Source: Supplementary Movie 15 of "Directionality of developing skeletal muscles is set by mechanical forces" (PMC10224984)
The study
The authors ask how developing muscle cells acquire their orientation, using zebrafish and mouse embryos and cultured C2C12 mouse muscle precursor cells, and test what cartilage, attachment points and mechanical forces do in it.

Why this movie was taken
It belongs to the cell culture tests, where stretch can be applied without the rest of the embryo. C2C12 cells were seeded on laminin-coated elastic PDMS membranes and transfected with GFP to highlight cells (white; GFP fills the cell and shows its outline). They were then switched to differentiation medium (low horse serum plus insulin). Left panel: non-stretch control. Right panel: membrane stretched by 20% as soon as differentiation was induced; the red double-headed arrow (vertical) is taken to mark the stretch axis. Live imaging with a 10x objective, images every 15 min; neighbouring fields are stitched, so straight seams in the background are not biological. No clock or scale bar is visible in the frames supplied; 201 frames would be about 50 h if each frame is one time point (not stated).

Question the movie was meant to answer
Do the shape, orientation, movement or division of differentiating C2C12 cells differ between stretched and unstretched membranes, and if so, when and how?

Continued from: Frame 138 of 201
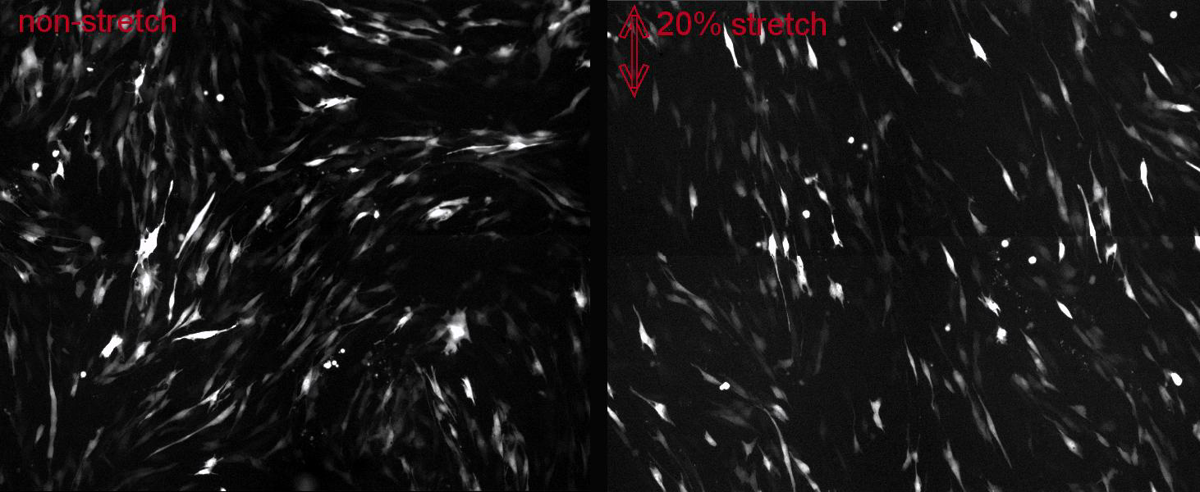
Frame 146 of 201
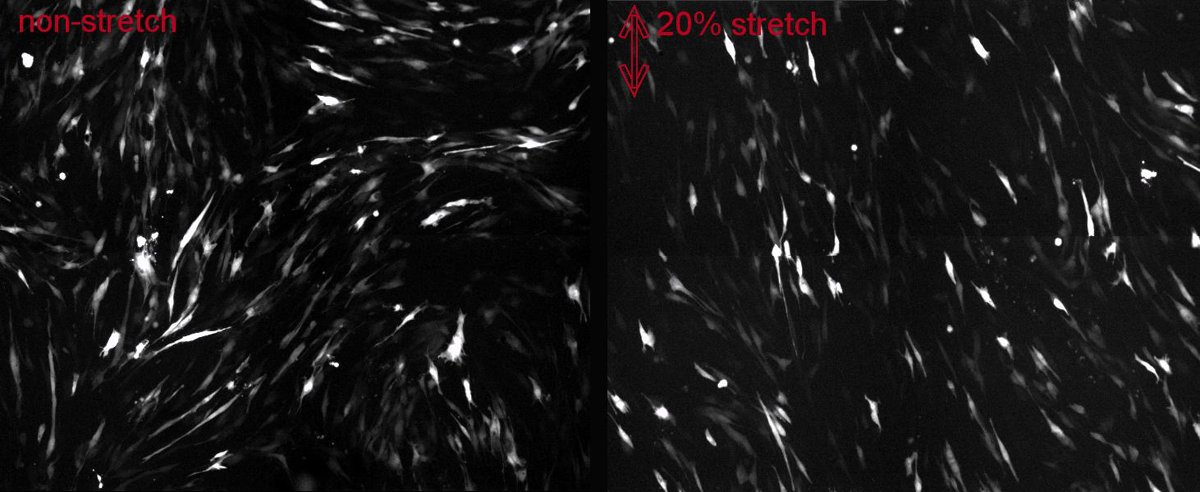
Death is now removing myoblasts from both cultures, including well-aligned ones. The large tailed spindle in the unstretched left-central group withdrew its tail, rounded, then blebbed into lobes and fragments, all within about five frames (just over an hour if each is one time point), a sequence that favours apoptosis. Under stretch, the near-axial spindle by the right edge broke into specks within about two frames, so alignment does not guarantee survival.

Division also continues: a dim unstretched cell in the central stream rounded, became a doublet at the next view and gave way to elongated cells by the one after, probably daughters respreading along their neighbours.

The tilted axial bias persists under stretch, but a round lower-right cell respread nearly crosswise, so respreading can still miss the cue. The lower-left doublet-like body stays compact, which weakens my division reading. Unstretched, the broad spiky cell narrowed toward the marked axis without stretch. Neither culture shows clear fusion.

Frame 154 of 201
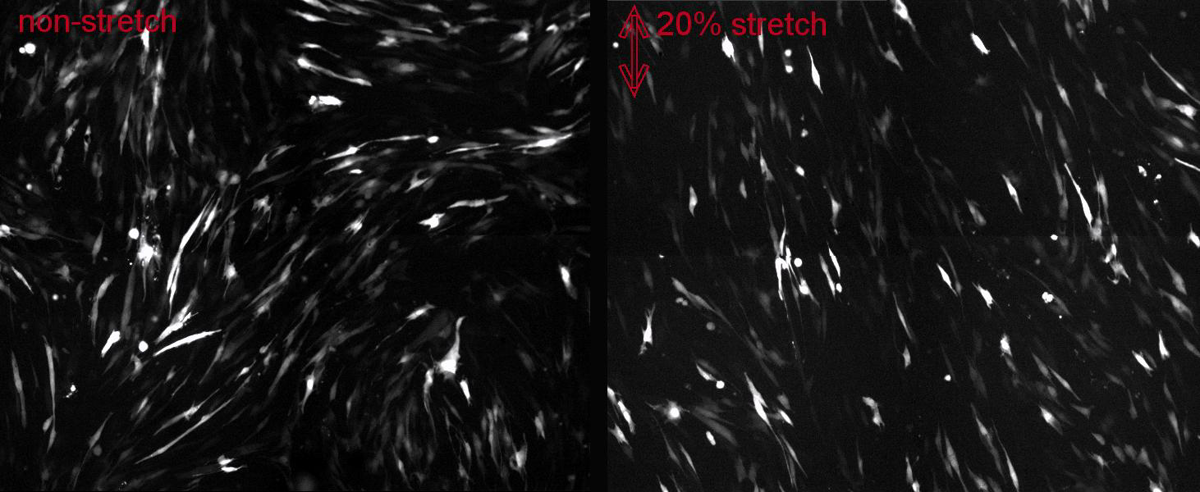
Unstretched myoblasts are tightening local alignment through contact with neighbours. In the left-central group, a broad, branched cell beside the long bright spindle lost its side arms and became a parallel spindle over the last few frames. The spindle and the separate cell below it slid into side-by-side overlap while their outlines stayed partly distinct, so this is bundling, perhaps preparing for fusion, rather than a demonstrated myotube. An irregular cell at the base of this group became a smooth ball within about four frames and has not visibly divided; mitotic arrest or loosening adhesion could explain that.

Under stretch, a right-hand near-axial spindle lengthened into the shared oblique tilt, so alignment still follows an axis set off from the strain. The left-hand spindle became many-pointed, then narrowed near the axis again, suggesting that its end adhesions outlast its side protrusions. Near the upper middle, a lumpy cluster with loose specks resolved into two smooth round bodies that drifted apart along the axis without respreading. The specks favour dying cells over a pair of daughters.

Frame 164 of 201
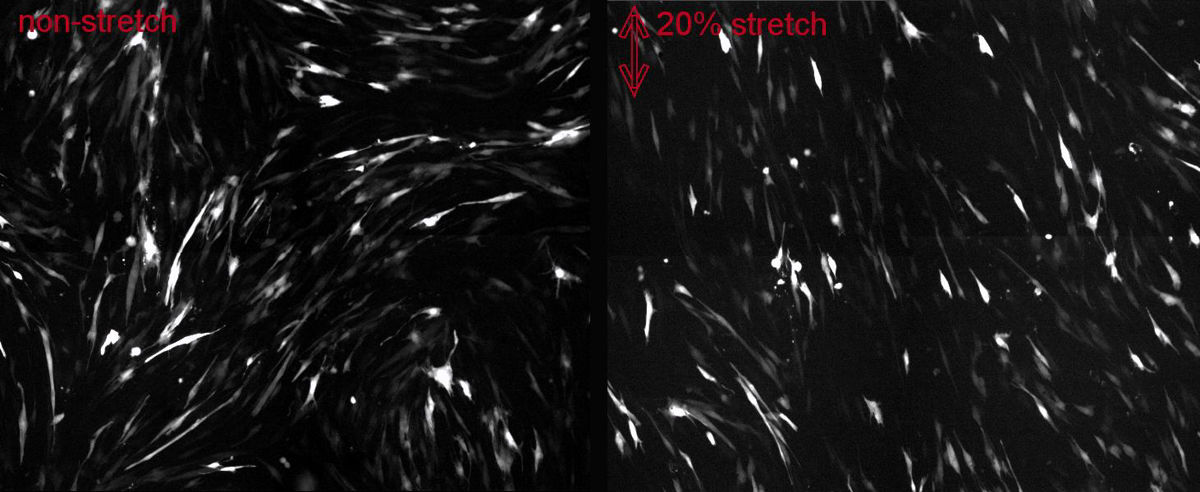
Myoblasts in the unstretched culture still take opposite shape paths within one curved stream. A compact cell extended a tapered process along the stream toward a spindle that was lengthening in the same direction, probably by contact guidance. Nearby, a near-axial spindle lost its two-ended form and ended with several thin spikes, while the large branched cell's thick upper arm became thin and beaded, probably as its adhesions weakened. The smooth ball in the left-central group still has not divided, which weakens mitosis as its explanation.

Under stretch, the bias persists but is not uniform. Lower-left spindles lengthened alongside one another into a distinctly oblique stream, so neighbours seem to be redirecting the axial cue. A right-hand cell body shifted upward along its own axis, leaving a thin trailing process. Specks appeared in the central column, favouring apoptosis. The stacked upper pair vanished one after the other while still round, within about two frames, so they were probably dying bodies that came loose rather than daughters that respread. No clear fusion is visible.

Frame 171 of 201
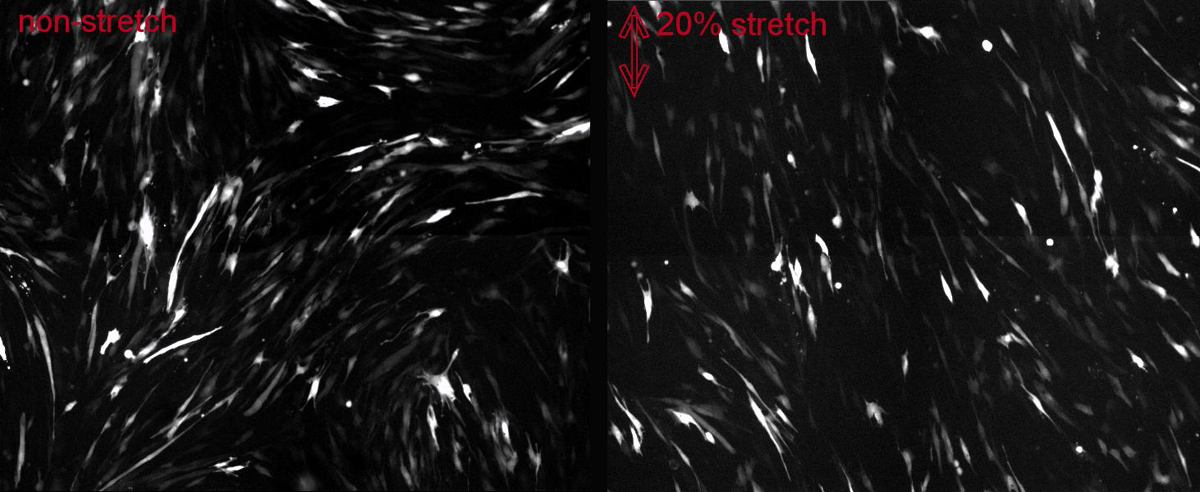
Unstretched myoblasts continue to fuse along their streams. In the lower-left stream, a slender spindle became longer, wider and dimmer within one frame at frame 165: its peak GFP fell by about a third and its area grew by about a third with the total unchanged, as if its cytoplasm had spread into a dark neighbour lying end to end. The bundled cells in the left-central group share a smoother, almost continuous outline, which is closer to fusion but shows no such sudden dilution, so tight overlap still fits. At the left edge, a compact cell broke into lasting specks within about three frames, favouring apoptosis. The nearby smooth ball still has not divided, while the large branched cell replaced its thick arm with short spikes.

Myoblasts on the stretched membrane keep moving and reshaping along the shared tilted axis, so the cue seems to guide polarity without immobilising cells. An upper spindle shifted lengthwise along the strain axis. In the right-hand chain, one cell drew into a long, slightly oblique rod while its neighbour compacted beside the lower end, leaving a thin process below. Their changing outlines indicate contact, not demonstrable fusion. An oblique upper-right spindle became a smooth ball by the end, in a few frames; mitotic entry and detachment are both possible.

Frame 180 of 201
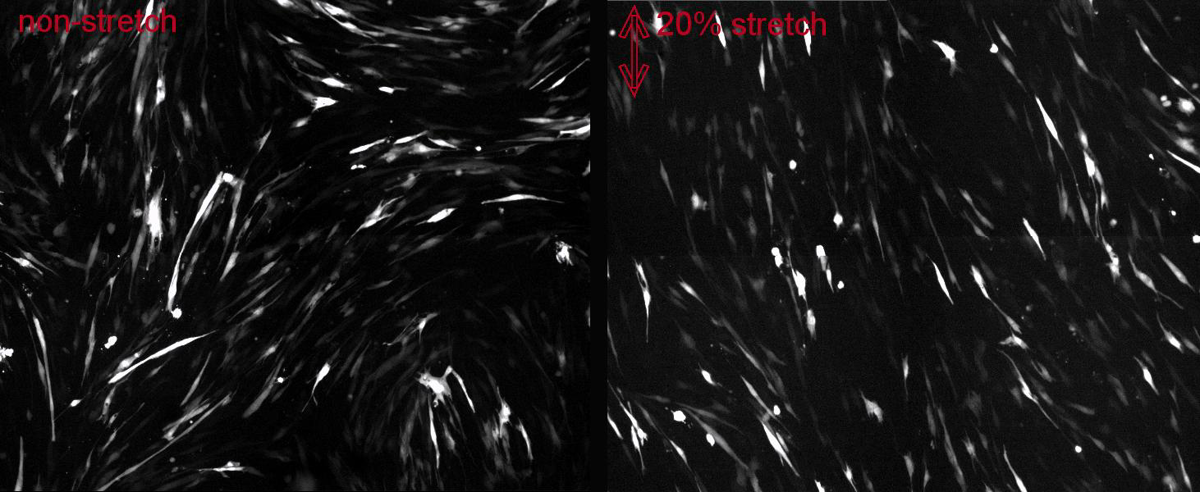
Unstretched myoblasts are forming longer, more continuous chains within their local stream, still without a stretch cue. At about frame 176, the oblique spindle below the bright bundle lengthened abruptly within one frame, filling what had been a dark gap beyond its lower end with bright GFP. That is too fast for growth and probably reflects fusion with a GFP-poor neighbour, although end-to-end overlap is not excluded because the signal is saturated. A small ball at that junction drew out along the spindle earlier, so rounding there was reversible. The bundle's upper tip has met a dim neighbour under a bright cap, while the small cell at its lower end stayed elongated, then rounded abruptly at the last view; mitosis, detachment or early death could explain that. A branched right-edge cell also contracted into a tufted body.

Under stretch, the tilted axial bias persists and division has not stopped. A dim upper-right cell beside a bright spiky one rounded and became a doublet at the next frame, probably dividing. The smooth upper ball turned briefly two-lobed, then stayed as a smaller ball with no spread daughters, which weakens mitosis there.

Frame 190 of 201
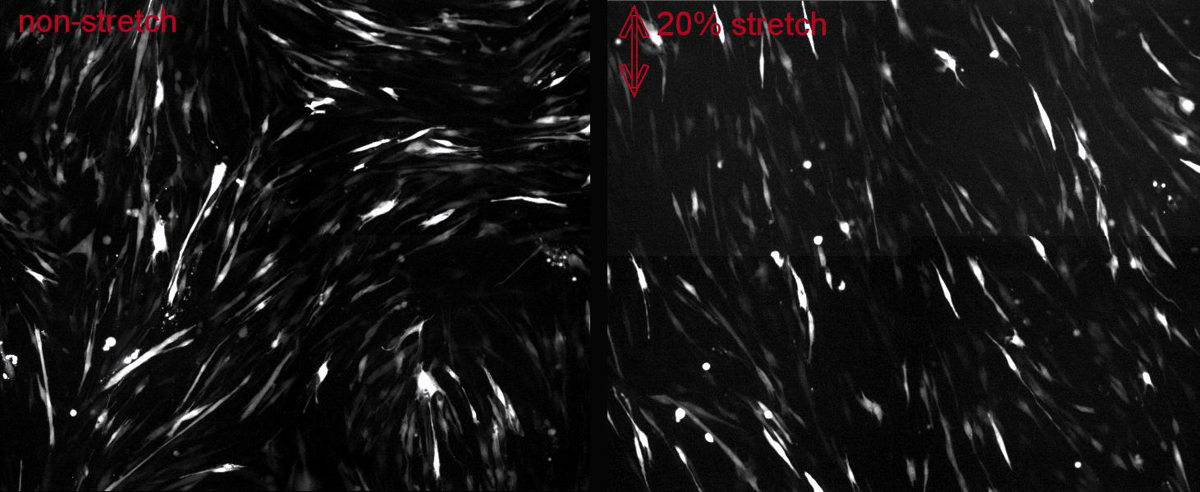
An unstretched myoblast has almost certainly fused with a neighbour. The long oblique cell below the bundle forked within one frame at frame 182 (about 45 h if each frame is one time point): a second arm, dark until then, lit up along its length, and over the next frames the original arm and shared trunk dimmed as the new arm stayed bright. GFP spreading into an unlabelled cell while the donor is diluted is what opening of the two membranes predicts; the two arms probably are the still unmerged ends of the partners. Nuclei are unmarked, so how many cells have joined is unknown. Death trims the same chains: the small cell at the bundle's lower end broke into specks within two or three frames of rounding, and the tufted right-edge myoblast fell apart gradually. The bundle's bright mass collected at its upper end over a thinner lower part, by flow within one cell or by sliding of two.

Under stretch, the tilted bias persists. Two stacked central bodies became one longer near-axial outline, by joining or overlap. A bright upper cell rounded, was a doublet two frames later and respread with four pointed ends, so it is probably dividing. Toward the right, one spindle compacted, another drew in its long tail and specks spread nearby, so elongation remains reversible.

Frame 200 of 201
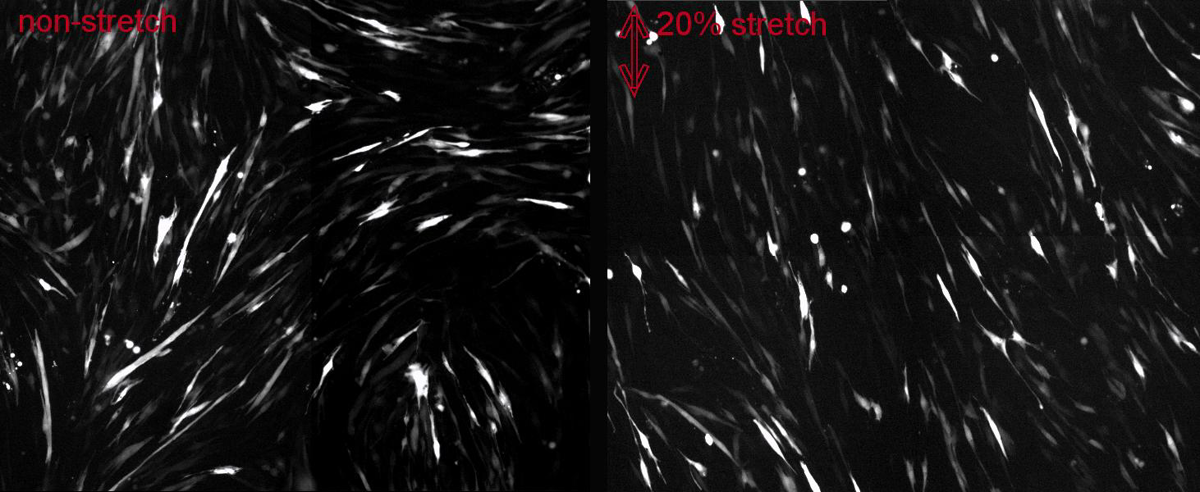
Myoblasts in the unstretched culture are still lengthening along their local direction. The upper end of the forked, probably fused cell advanced abruptly within one frame at about frame 196, perhaps by taking in another neighbour. The bright bundle's blunt upper end tapered into a point along the stream over several frames, and its GFP became more evenly spread, by renewed spreading of the tip or sliding of overlapping cells. The branched cell beside it gathered its lower spikes into a tail. In the parallel chain, a bright ball appeared abruptly at the last view, too late to separate mitosis from detachment.

Under stretch, the spiky upper cell has separated into two daughters, which drew out as parallel spindles along the shared tilted axis within about seven frames and then touched again, so a late division has kept the local direction. A lower-right spindle extended side arms, so shape remains labile. Two lower-left round bodies disappeared, by respreading or detachment.

Across the movie, stretched myoblasts keep and strengthen one shared axis, about 25° from the arrow, through repeated reshaping and lengthwise crawling; unstretched cells elongate, divide and fuse too, but in variously oriented streams. Since GFP-positive density differs, crowding may also contribute.

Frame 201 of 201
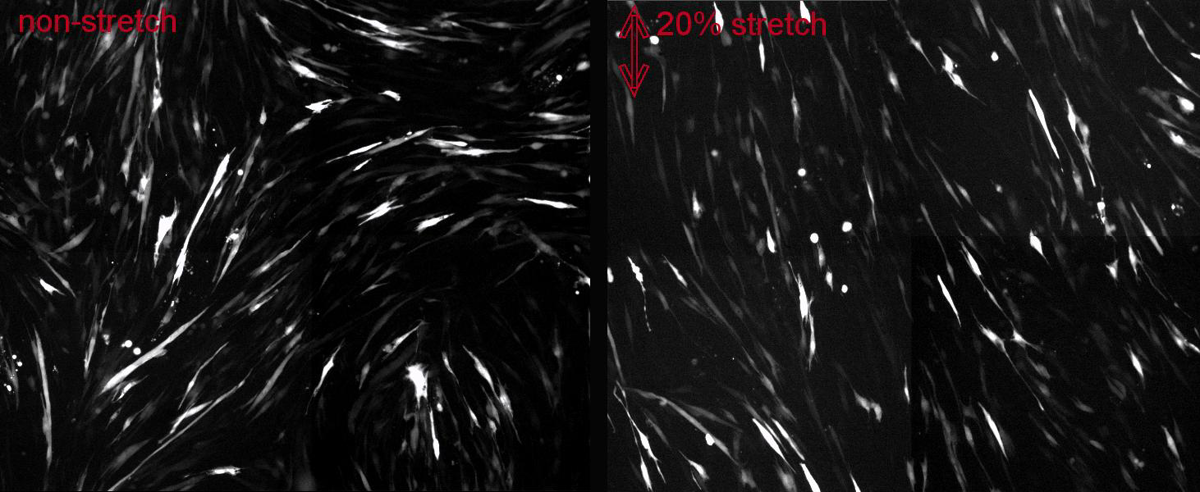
Death and small-scale reshaping are the only clear changes in this last step (15 min if each frame is one time point), too short for either population to reorient. Under stretch, a bright, compact myoblast at the lower end of the right-hand chain broke into several lumps and specks strung roughly along the strain axis, which favours apoptosis. A dim round body farther down is no longer seen, but that part of the field also darkened, so its loss cannot be read as detachment.

In the unstretched culture, the ball that had just appeared in the parallel chain turned lumpy and shed specks, and no doublet replaced it, which favours death over the mitosis I left open. The long-tailed branched cell beside the bundle kept its tail, so its end adhesion still holds. The probable fusion product in the stream below kept its continuous outline, which fits a lasting union rather than a passing overlap. The curved streams and the tilted bias are otherwise unchanged.

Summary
C2C12 myoblasts grip laminin through adhesions coupled to contractile actin and orient by choosing which protrusions to keep. Times assume one frame per 15 min. Stretched cells were already biased at frame 1, with about 70% of spindles within 30° of the arrow against a third in the control. Much of this could be passive deformation. The bias did not strengthen by frame 26 (about 6 h), but its mean axis swung off the arrow and settled about 25° away by frame 74 (about 18 h). Order then rose steadily, from about 0.5 (0 random, 1 perfect) to 0.85 at the end, while individual cells rounded, branched and turned again; one crosswise-ended cell realigned by frame 129 (about 32 h).

Unstretched cells elongated too, forming curved streams by frame 63 (about 15 h) that became longer and smoother, probably through contact guidance; their overall order stayed near 0.3. Divisions continued to about frame 187 (46 h), and fragmentation suggesting apoptosis occurred in both cultures. Probable fusion appeared in the control at frames 127, 165 and 182 (about 31, 41 and 45 h): GFP filled a dark neighbour within one frame while the donor dimmed. None was resolved under stretch, where fewer bright cells make it harder to see. Stretch therefore probably sets an early bias that repeated adhesion turnover maintains and tightens.

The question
Orientation differs most clearly: stretched cells share one tilted axis from the start, increasingly so, whereas unstretched streams point many ways. Shape hardly differs, since median length-to-width rises from about 2 to nearly 4 under stretch and from 1.8 to 3.4 without it. Movement differs in direction more than distance: both crawl about one body length in six hours at first and less later, mostly along their own axes, but only stretched cells share a movement axis, and it grows stricter with time. Division occurs in both (stretched, frames 16, 67, 80, 83 and 187; unstretched, frames 81, 114 and 143). Daughters often follow the local axis, but a crosswise pair under stretch shows exceptions, and rates cannot be compared. With no pre-stretch view, one field per condition and more GFP-positive cells in the control, early bias and crowding remain confounders.

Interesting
First, unstretched streams arch around a lower-central point, with a large branched cell near its core (frames 164–201). This resembles a comet-shaped orientation defect; in other C2C12 monolayers cells gather and stack at stationary defects of this kind (PMC10019763). The arch is clear; its effect on the cell is a guess. Map orientation fields, shape and death across many cultures, and test whether stretch removes such defects.

Second, stretched cells settle about 25° off the arrow, near 12° in the upper left and near 30° elsewhere. Because the axis swung away over hours, a misdrawn arrow alone does not explain it; membrane shear, intrinsic cell chirality or neighbour guidance could. The tilt is well supported, its cause unknown. Track beads for local strain, rotate the stretch axis and vary density.

Third, daughters often respread along the local stream, with or without stretch (frames 67, 80, 85, 94, 121, 195), suggesting that neighbours or surviving retraction fibres carry orientation through mitosis. I am moderately sure, from few events. Label nuclei and membranes, measure mother–daughter angles, and cut retraction fibres by laser; the same labels would count fusions in each culture.

